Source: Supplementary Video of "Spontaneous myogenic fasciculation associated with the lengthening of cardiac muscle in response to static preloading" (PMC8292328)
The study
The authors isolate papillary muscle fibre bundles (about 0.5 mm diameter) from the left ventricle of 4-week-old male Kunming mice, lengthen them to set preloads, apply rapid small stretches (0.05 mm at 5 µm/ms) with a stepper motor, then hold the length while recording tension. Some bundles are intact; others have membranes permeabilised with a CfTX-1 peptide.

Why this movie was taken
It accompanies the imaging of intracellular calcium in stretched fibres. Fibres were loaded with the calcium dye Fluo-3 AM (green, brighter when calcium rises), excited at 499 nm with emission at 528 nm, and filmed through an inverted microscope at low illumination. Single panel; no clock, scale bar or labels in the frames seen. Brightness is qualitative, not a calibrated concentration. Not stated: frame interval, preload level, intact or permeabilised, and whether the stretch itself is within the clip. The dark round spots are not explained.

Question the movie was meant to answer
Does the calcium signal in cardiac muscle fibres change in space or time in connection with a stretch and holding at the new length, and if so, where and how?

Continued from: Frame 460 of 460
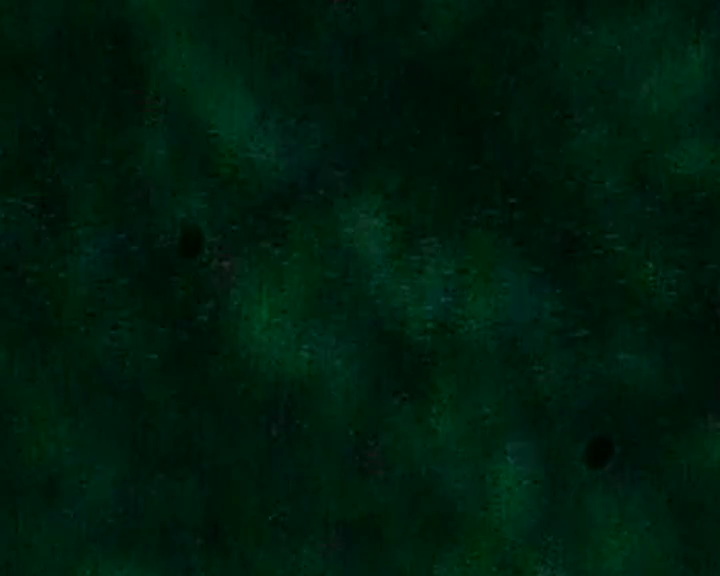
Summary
Papillary muscle shortens when calcium entering cardiomyocytes triggers ryanodine receptor release and calcium-bound troponin C permits crossbridges; SERCA and sodium-calcium exchange then restore low calcium. Stretch loads titin and collagen and, in other cardiac preparations, can promote calcium release or entry (for example spark rate in mouse myocytes, PMC7179564).

Here the bundle stays quiet from frame 1 to 164, with weak, patchy Fluo-3 fluorescence and only slow creep. Three abrupt displacements follow. At 165–168 the old pattern blurs and a curved band with a bright spot replaces it, while field-average signal rises by nearly a fifth. At 174–176 this pattern shifts along the streak direction by about 15% of the field width, becoming two oblique streaks. At 224–226 it shifts the same way by about 8%. Neither later shift raises the field average, which falls about 3–4% each time. The tissue does not spring back; after 224 it creeps back only partly by the end.

From 230 onward Fluo-3 shows no sustained rise or wave, but the same central patches brighten briefly at 260, 327 and 392.

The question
The movie answers this only partly. The Fluo-3 signal changes in space and time, but no displacement is marked as a stretch. If they are stretch steps, the responses differ: only the first coincides with a lasting, field-wide brightening. The tissue before and after that step cannot be matched, so raised calcium cannot be separated from brighter tissue entering view.

While the tissue holds position after the second and third shifts, there is no lasting rise. The clearest local changes are the three brief transients near the centre, 13–22% above rest, a few frames long and about 66 frames apart. They begin some 35 frames after the last shift and are well outside the flicker. They could be calcium release with local contraction, or recurring movement or tilt. Small or fast responses could still be missed, because the signal is weak and uncalibrated.

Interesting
1. The second and third displacements run in the same direction along the streaks and last, while the dark spots stay fixed. The third moves the field almost uniformly, so little strain is measurable within view. I am confident of the shifts and unsure whether stretch steps or stage movement caused them. Tracking fiducial beads with synchronised motor position and tension would separate uniform translation from strain.

2. Neighbouring streaks keep different Fluo-3 brightness for hundreds of frames. Cell groups may differ in resting calcium, but dye loading or depth is more likely. The persistence is clear; a calcium difference is only a guess. Ratiometric dye or a calcium-insensitive co-dye with confocal imaging would test it.

3. The central patches brighten at 260, 327 and 392, and at the first event the streak above them slides and returns with a peak two frames later. I am confident the brightenings recur, but have low confidence in the cause: the dip that follows each one and the dimming of a distant patch suggest motion contributes. Three events are also few for claiming a rhythm. Fast confocal imaging of a motion-stabilised bundle, with and without ryanodine receptor block or a myosin inhibitor, and with solution flow stopped, would test it.

